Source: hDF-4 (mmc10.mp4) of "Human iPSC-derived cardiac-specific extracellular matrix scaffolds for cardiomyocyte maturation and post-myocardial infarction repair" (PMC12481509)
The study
The authors grow fibroblast sheets on micro-grated PDMS, remove the cells, and seed human iPSC-derived cardiomyocytes on the matrix left behind. They compare matrix from iPSC-derived cardiac fibroblasts, primary adult cardiac fibroblasts and dermal fibroblasts, with collagen-I-coated cover glass as a further comparison.

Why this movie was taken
It is one of four hDF videos, within a set covering all four substrates, recorded after 7 days of culture for digital image correlation, which tracks local displacement and strain. From its label, it shows cardiomyocytes on the non-cardiac dermal fibroblast matrix (hDF-ECM). It is a single panel that looks like transmitted light, with no fluorescent marker evident; the methods call the recordings confocal videos. No clock, scale bar or label is visible in the two frames seen. The frame interval is not stated; the analysed field is given as 704 × 532 µm, but this file has a different aspect ratio, so scale is uncertain. The first frame is much darker than the last; the reason is not stated.

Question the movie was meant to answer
Do the cardiomyocytes on this matrix move, and if so, how often, how much and in which direction?

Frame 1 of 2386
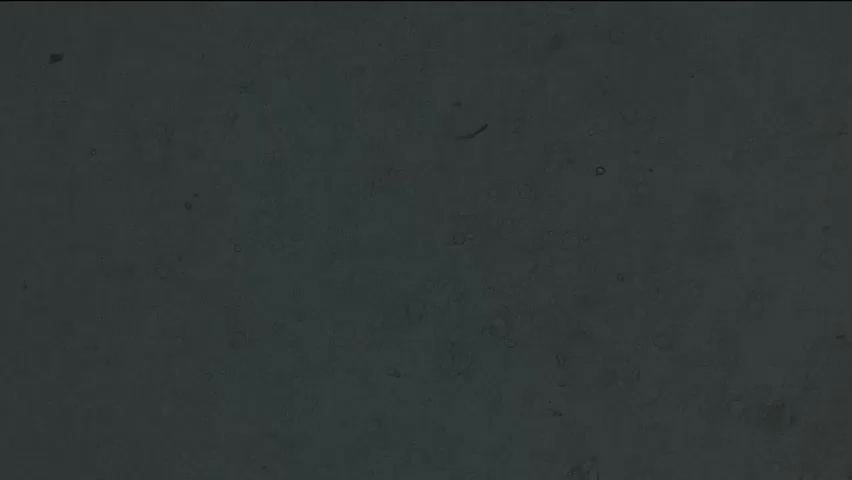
The system is a layer of human iPSC-derived cardiomyocytes, seven days in culture on matrix left by dermal fibroblasts. That matrix is probably rich in collagen and fibronectin, and because the fibroblasts grew over micro-gratings, its fibres may carry an alignment that the cardiomyocytes sense through integrins. In other work, such immature cardiomyocytes pace themselves: the membrane depolarises spontaneously, calcium enters through L-type channels and triggers more release from the sarcoplasmic reticulum, and calcium binding to troponin lets myosin pull on actin. Gap junctions can pass the excitation between neighbours, while adherens junctions and integrin adhesions transmit the force, so a beat should appear as a brief, reversible displacement. The recording asks whether this non-cardiac matrix supports that motion, how often and how far the cells shorten, and whether they share an axis.

At this moment the contractile state is unknown, since one frame cannot separate rest from shortening. The cells lie in a thin, low-contrast layer: only scattered faint rounded outlines, possibly cell bodies or remnants, and a few darker patches stand out, without clear borders, striations or a common orientation. The dim illumination could hide all of these, so their absence does not argue against organised, beating muscle.

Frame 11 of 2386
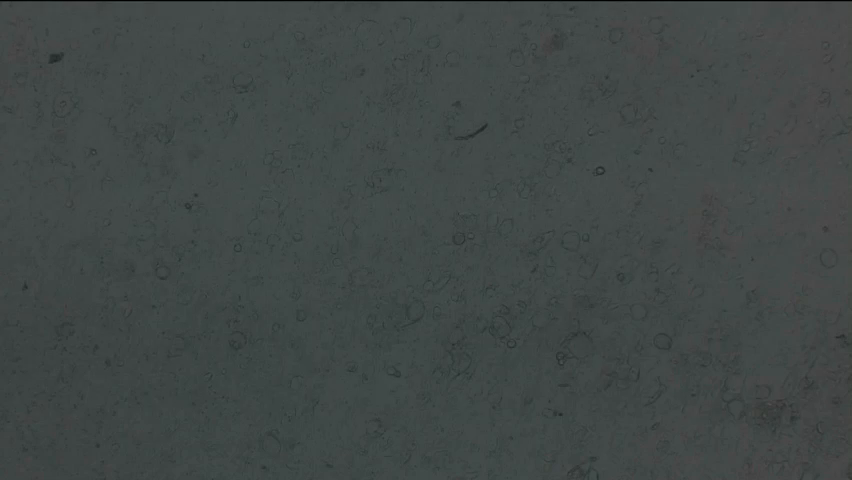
The cardiomyocyte layer shows no detectable contraction over these ten frames. Rounded bodies and the short curved strand keep their positions and spacing, with no shared shift or recoil. The cells may be between beats, with calcium returned to the sarcoplasmic reticulum and few cross-bridges pulling. Equally, they may be quiescent, or shortening too little to register. iPSC-derived cardiomyocytes often pause for about a second between beats, so without a frame interval this short stretch cannot separate these states.

The many rounded outlines, some paired or clustered, become visible as the image brightens, so their appearance is not cell growth or rounding. The earlier impression of sparse outlines came from the dim start. They vary in size and could be loosely attached or dying cells, blebs or vesicles on a flatter layer whose borders remain unresolved. A few slender outlines near the centre run obliquely, but too few to show that the matrix has aligned the cells.

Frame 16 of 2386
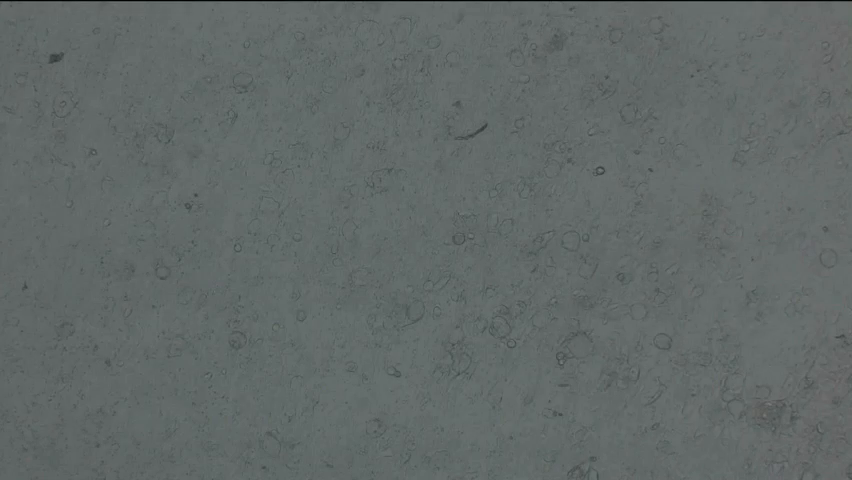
The cardiomyocyte layer still shows no visible shortening. Rounded bodies, the slender outline touching one of them and a ragged-edged cluster nearby all keep their shapes and mutual spacing, without the pull toward a common point and recoil that a beat should produce. The whole field brightens abruptly within one frame, which fits a change in illumination or exposure rather than cells thickening as they contract.

The simplest reading is rest between beats, or quiescence. A third possibility is near-isometric contraction: if the cells are firmly held by integrin adhesions to matrix on a stiff support, cross-bridges could build tension with displacement too small to see here. Five more frames of unknown duration cannot separate these. The rounded bodies are also imperfect reporters, because any that are loosely attached, or dead, may not follow the contractile cells beneath them.

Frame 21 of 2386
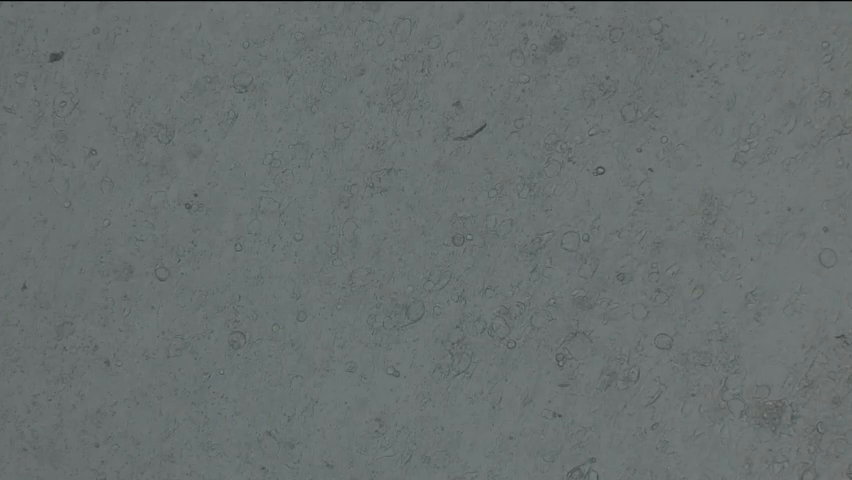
The cardiomyocyte layer contracts: its first visible beat begins between frames 17 and 21, and by frame 21 much of the layer is near full pull. This settles the earlier doubt for this field: the cells are not quiescent. The scalloped body and the dark rounded cell with its small attached neighbour shift together by about 1 µm, if the image spans roughly 704 µm, which is only a few percent of a cell's width and easy to miss by eye.

The dense granular cluster begins to shift the opposite way, and the small dark ring-like cell hardly moves, so this is local pulling within the layer rather than a shift of the dish. The rise takes four frames or less, as expected when an action potential releases calcium almost at once and many cross-bridges attach together, though neither is labelled here. The image brightens at the same time, but brightening alone would not move neighbouring bodies in opposite directions.

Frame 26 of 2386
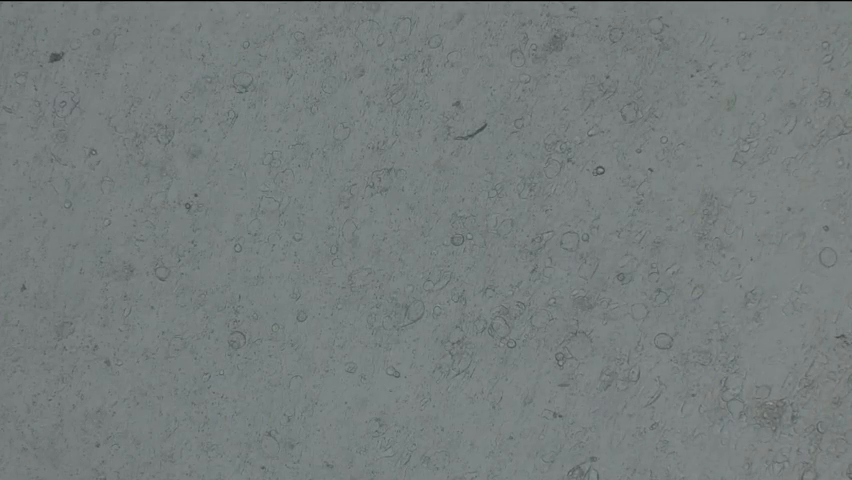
The cardiomyocyte layer is held in contraction. From frame 21 to 26 the pull across the field stays near its maximum, so this is the contracted phase of a beat and not a resting reference. The scalloped body and the dark cell with its small attached neighbour remain displaced by about 1 µm, if the image spans roughly 704 µm, and the granular cluster has now moved further in the opposite direction.

The direction of the pull is not fixed. The dark cell's displacement swings round while its size stays about the same, and the cluster reaches its pull later than the scalloped body. Neighbouring cells therefore probably build force at slightly different times, and each body follows the changing balance between them. In other iPSC-derived sheets, contraction likewise starts at several sites even when excitation spreads from one (PMC7511828). High cytosolic calcium would keep troponin permissive through this phase, but no calcium signal is recorded.

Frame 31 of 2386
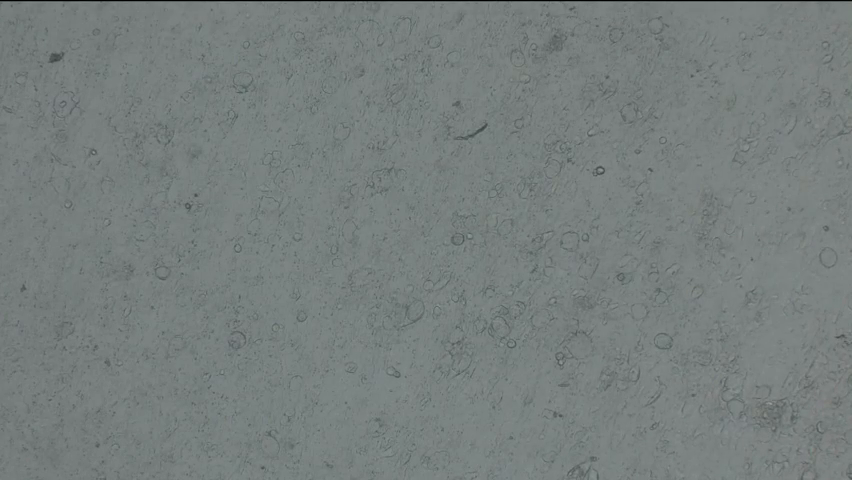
The cardiomyocyte layer is at the end of its contracted phase. The pull stays close to maximum until about frame 29 and is beginning to ease by frame 31. The scalloped body and the dark cell with its small attached neighbour are still displaced from rest, while the granular cluster is still drawn the opposite way.

The hold of roughly ten frames, between a rapid rise and the release now starting, is the shape of a cardiac twitch: force lasts while calcium stays raised, then falls as SERCA and the sodium-calcium exchanger clear it. These steps are known from other work and are not seen here. Overall brightness is nearly steady now, so the displacement cannot be put down to illumination. Many bodies stay displaced together, which suggests that the cells are electrically coupled, probably through gap junctions, although mechanical pull from a few strong cells would also carry passive neighbours along.

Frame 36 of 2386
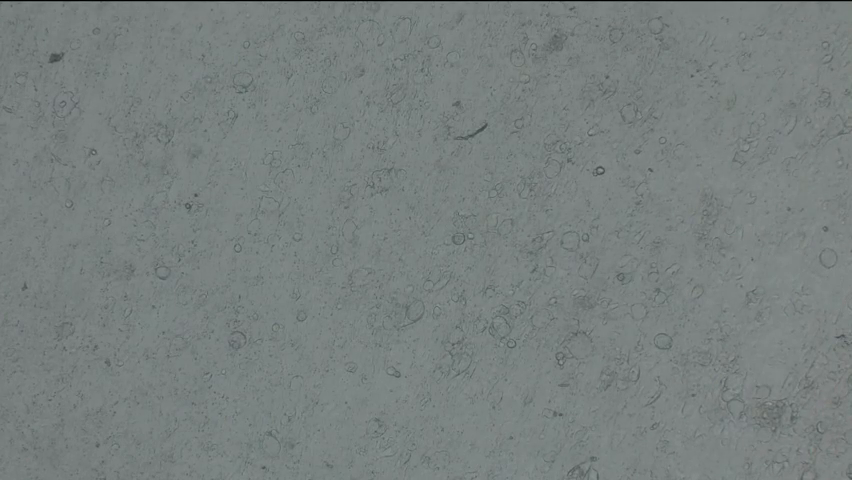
The cardiomyocyte layer is relaxing. By frame 36 most of the displacement has been lost, and the bodies are moving back toward the places they held before the beat. The scalloped body and the dark cell with its small attached neighbour recoil together, and in the sparser part of the layer the ring-like body and the body containing smaller ones do the same, so both regions took part in the beat.

Relaxation probably reflects calcium being pumped back into the sarcoplasmic reticulum, so that troponin blocks further cross-bridge attachment. The return force then comes from whatever was strained during the beat: stretched neighbours, matrix and its support, pulling through integrin and cell-cell adhesions. The fall takes about ten frames, longer than the rise, as is usual when release is fast and calcium removal slower. The frame interval is unknown, so neither can be given in seconds.

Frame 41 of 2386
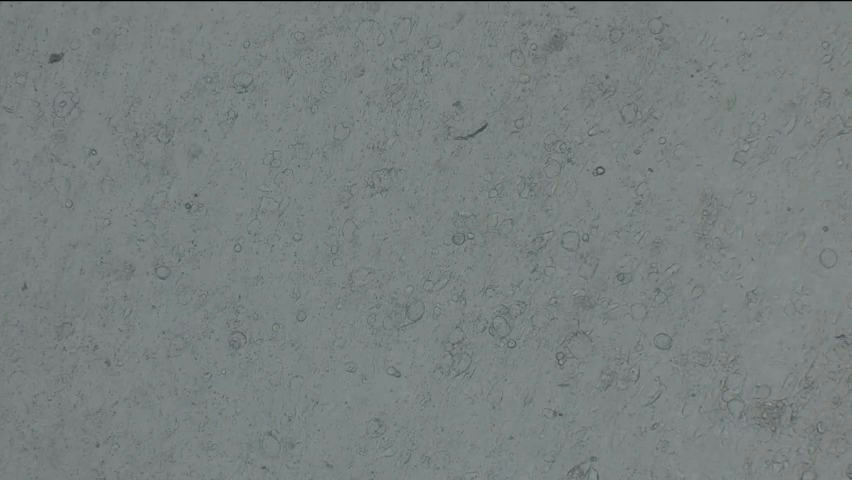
The cardiomyocyte layer has almost finished relaxing. Only about a tenth of the peak displacement remains at frame 41, and it is draining away slowly. The ring-like body and the dark cell with its small attached neighbour are nearly back in place, and the granular cluster retains slightly more of its shift.

This slow tail, after a quicker first release, may combine the last removal of calcium and detachment of cross-bridges with viscous recoil of the matrix and neighbouring cells. Other iPSC-derived sheets also show a fast and a slow phase of relaxation (PMC7511828). The bodies return close to their earlier positions, so they are attached to the layer rather than floating, and the layer behaves elastically: the beat has not dragged cells across the dermal matrix. Attachment and movement do not show that each rounded body is itself alive or contractile, since it may be carried by cells beneath it.

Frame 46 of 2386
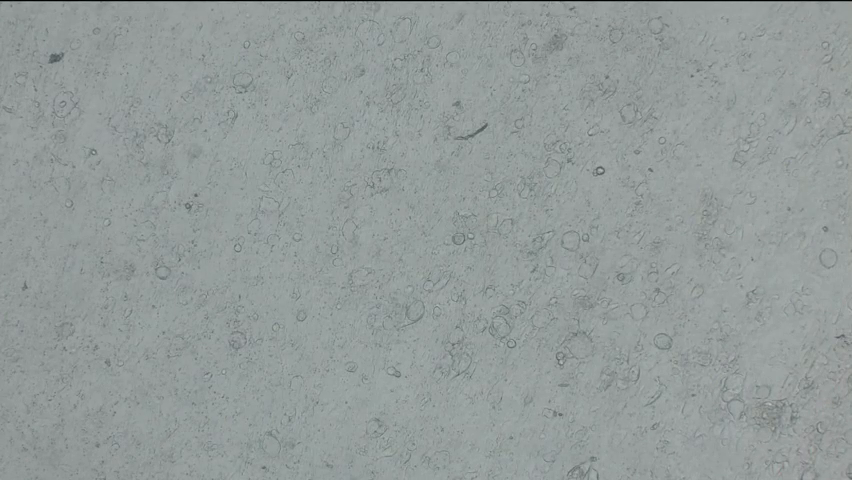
The cardiomyocyte layer is back at rest. By frame 46 the dark rounded cell with its small attached neighbour, the large ring-like body far from it and the granular cluster are back at their resting positions, to well within a tenth of the displacement they made during the beat. The first contraction and its relaxation have therefore lasted about 25 frames in all.

Full recovery matters for the next beat. In other iPSC-derived cardiomyocytes, resting calcium must be restored to the sarcoplasmic reticulum while membrane currents slowly depolarise the cell toward threshold; neither is visible here. The layer is now in the mechanical pause that corresponds to diastole. The field brightens again in and between cells alike, which fits illumination or exposure and not contraction, since the bodies do not move with it. One beat does not show whether the activity is rhythmic.

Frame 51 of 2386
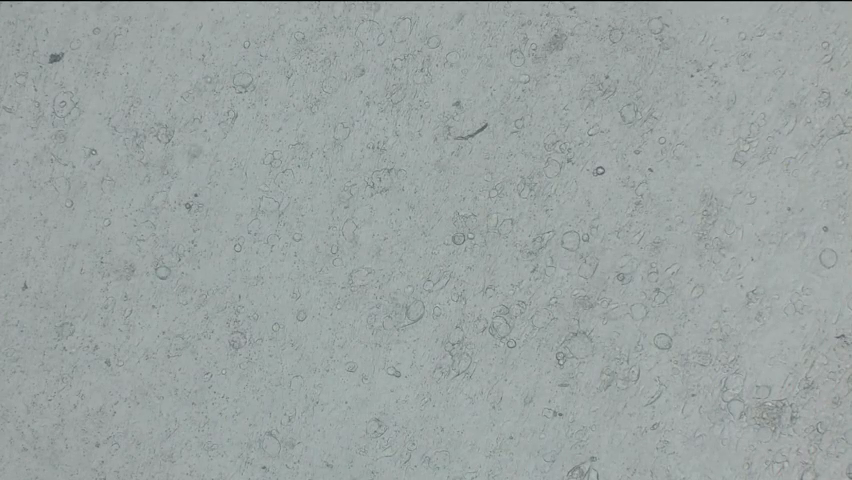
The cardiomyocyte layer rests between contractions. In the sparser part, the vesicle-filled rounded body, the smooth ring-like one and the small dark pair keep their spacing and their places, and the denser part is equally still. Because this layer has already beaten once, the stillness is a pause and not lasting quiescence.

During such a pause, in other iPSC-derived cardiomyocytes, pacemaker currents and small calcium releases act together to bring the membrane back to threshold (PMC13466060), while low cytosolic calcium keeps troponin from permitting strong cross-bridge pull. Nothing here reports the voltage or calcium. The slight brightening reaches cells and gaps alike, so it is not contraction. The sparse region is not mechanically empty: its bodies moved with the first beat, either because flat contractile cells lie there or because their neighbours pull on them.

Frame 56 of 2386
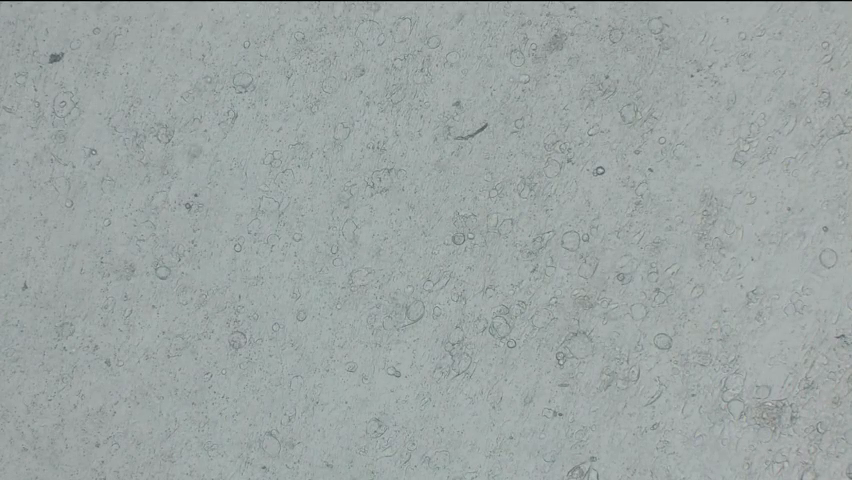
The cardiomyocyte layer is still in the pause after its first beat. In the denser part, the large rounded cell and its small neighbour, the curved strand and the overlapping rounded bodies hold their places and spacing, with no residual recoil. The tension of the beat has been fully released, and steady contracture is not adding to it visibly.

Fine streaks between the rounded bodies are somewhat clearer, and many lean obliquely like the slender outlines. They could be matrix fibres laid down along the gratings, or the edges of flat cells following them. Such alignment would matter because myofibrils tend to form along the cell's long axis and give shortening a preferred direction. In the first beat, however, neighbouring bodies moved in different and shifting directions, so the pull was not confined to one shared axis. Alignment by the matrix remains a hint, without resolved fibres or sarcomeres.

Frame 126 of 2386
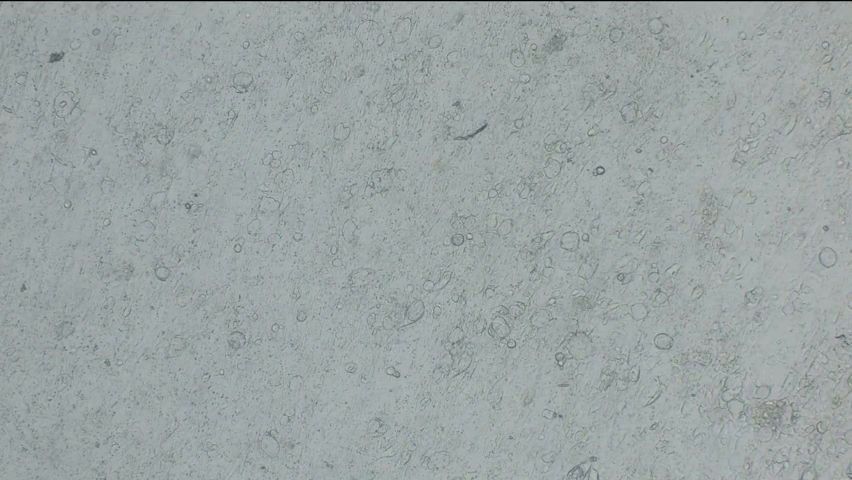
The cardiomyocyte layer beats twice more. Contractions begin near frames 68 and 115, and frame 126 falls just as the second starts to relax. The first came about 49 frames after the opening beat and the second about 47 later, so the cells are firing with a rhythm, apparently spontaneous since no pacing is mentioned.

The scalloped body, the dark cell with its small attached neighbour and the granular cluster repeat displacements close to those of the first beat and return to the same places in between. That repeatability suggests the same cells contract each time against the same attachments. Bodies in the sparse and dense parts begin to move within a few frames of each other, which fits excitation spreading through gap junctions faster than these frames can resolve. The return to rest between beats argues against sustained contracture or slow migration over this stretch.

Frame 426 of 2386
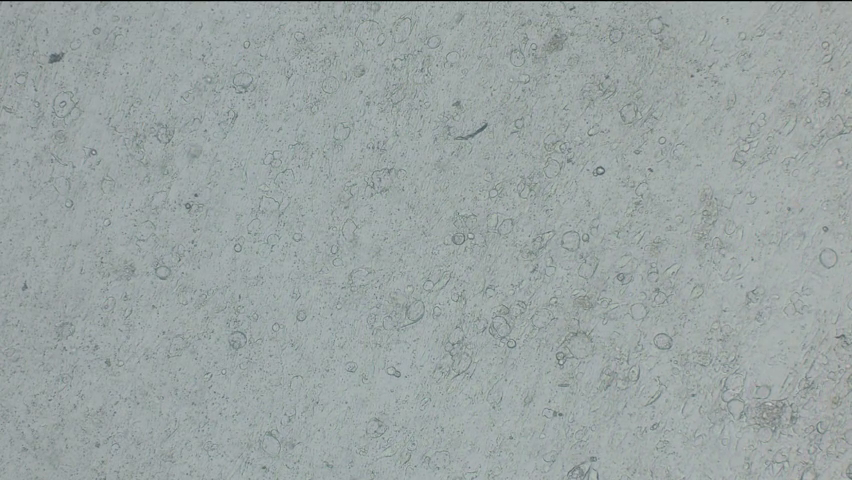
The cardiomyocyte layer keeps beating: it relaxes from the contraction in progress and then contracts five more times, beginning near frames 168, 223, 275, 331 and 384. Frame 426 falls in the rest that follows. The interval has lengthened from about 48 frames to about 52 to 57, so the pacemaking cells now fire slightly more slowly.

Each beat reaches nearly the same displacement. The small shift of a ring-like body relative to its neighbours is part of this: bodies move by different amounts and in different directions, because each is pulled by its own surroundings. The small dark ring-like cell moves far less than the scalloped body, for example. A stable amplitude suggests that each action potential releases a similar amount of calcium and that the sarcoplasmic reticulum refills between beats. This is inference, since calcium is not imaged. Between beats the layer returns to the same arrangement.

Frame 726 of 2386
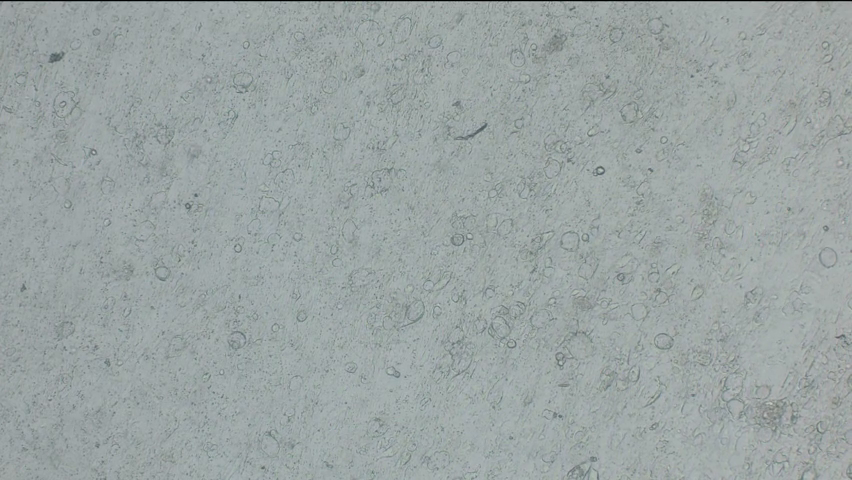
The cardiomyocyte layer contracts six times in this stretch, beginning near frames 441, 497, 551, 606, 659 and 715, and frame 726 catches the last of these still in contraction. The intervals stay at about 53 to 57 frames. Widely spaced views can land on rest or on contraction, and the displacement is so small that they look alike by eye.

The layer spends a little over a quarter of each cycle visibly shortened, and rests for much of the remainder. Such regularity would be expected if one pacemaking site, or a well-coupled group, drives the rest through gap junctions, because independent cells would fall out of step. The site of origin is not resolved: bodies across the field start to move within a few frames of one another. No detachment or compaction accompanies the repeated pulling, so adhesion to the dermal matrix holds.

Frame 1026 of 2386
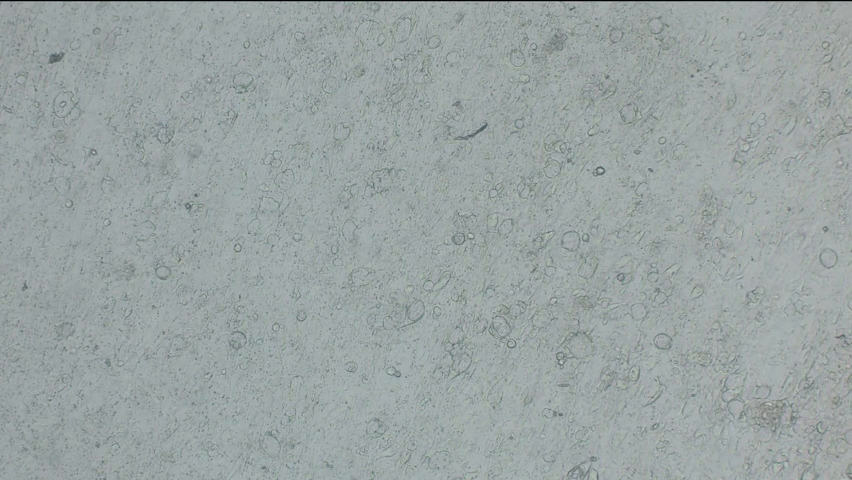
The cardiomyocyte layer contracts five more times, beginning near frames 767, 823, 876, 932 and 985, after relaxing from the beat in progress. Frame 1026 lies in a rest. The intervals remain at about 52 to 56 frames and the displacement keeps nearly the same size, so neither pacemaking nor force is visibly failing.

The slight shifts of small bodies belong to this beating. The dark rounded cell with its small attached neighbour moves farthest of the named bodies, just over 1 µm if the image spans about 704 µm. The granular cluster moves about half as much in nearly the opposite direction, so the layer is not sliding as one piece. Some cells must shorten while the regions between them are stretched. In a sheet fixed to its support this is expected, because one cell's shortening has to be taken up by its neighbours, and weaker cells may lengthen passively.

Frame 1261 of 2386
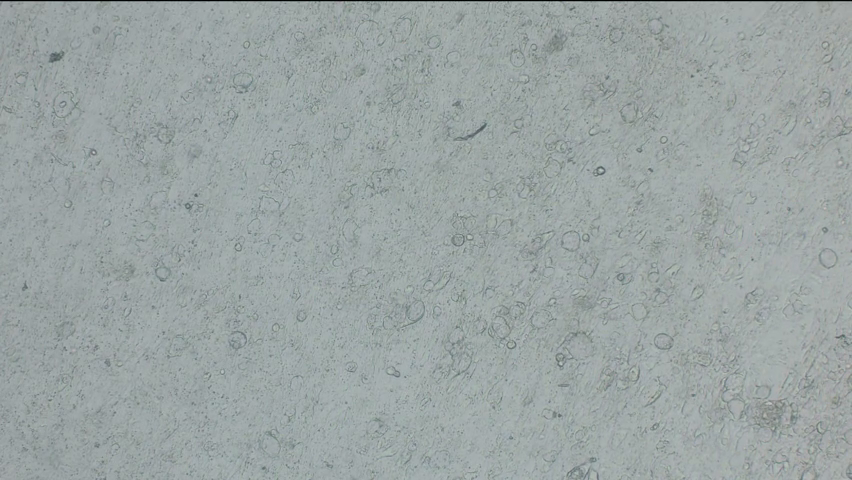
The cardiomyocyte layer contracts four times, beginning near frames 1043, 1099, 1151 and 1207, and starts another contraction just as frame 1261 is reached. At that moment the pull is still rising and the dark rounded cell with its small attached neighbour has just left its resting place. The interval stays near 52 to 58 frames, so the rhythm has been kept through half of the recording.

The path of each body is informative. The dark cell and the scalloped body are first drawn in one direction, which then swings round during the contraction, and they return by a different route from the outward one. Cells on different sides probably reach their peak force at slightly different times, or relax at different rates. Synchrony is therefore close but incomplete: excitation may spread quickly while calcium release and cross-bridge kinetics vary between immature cells. A calcium recording would be needed to tell these apart.

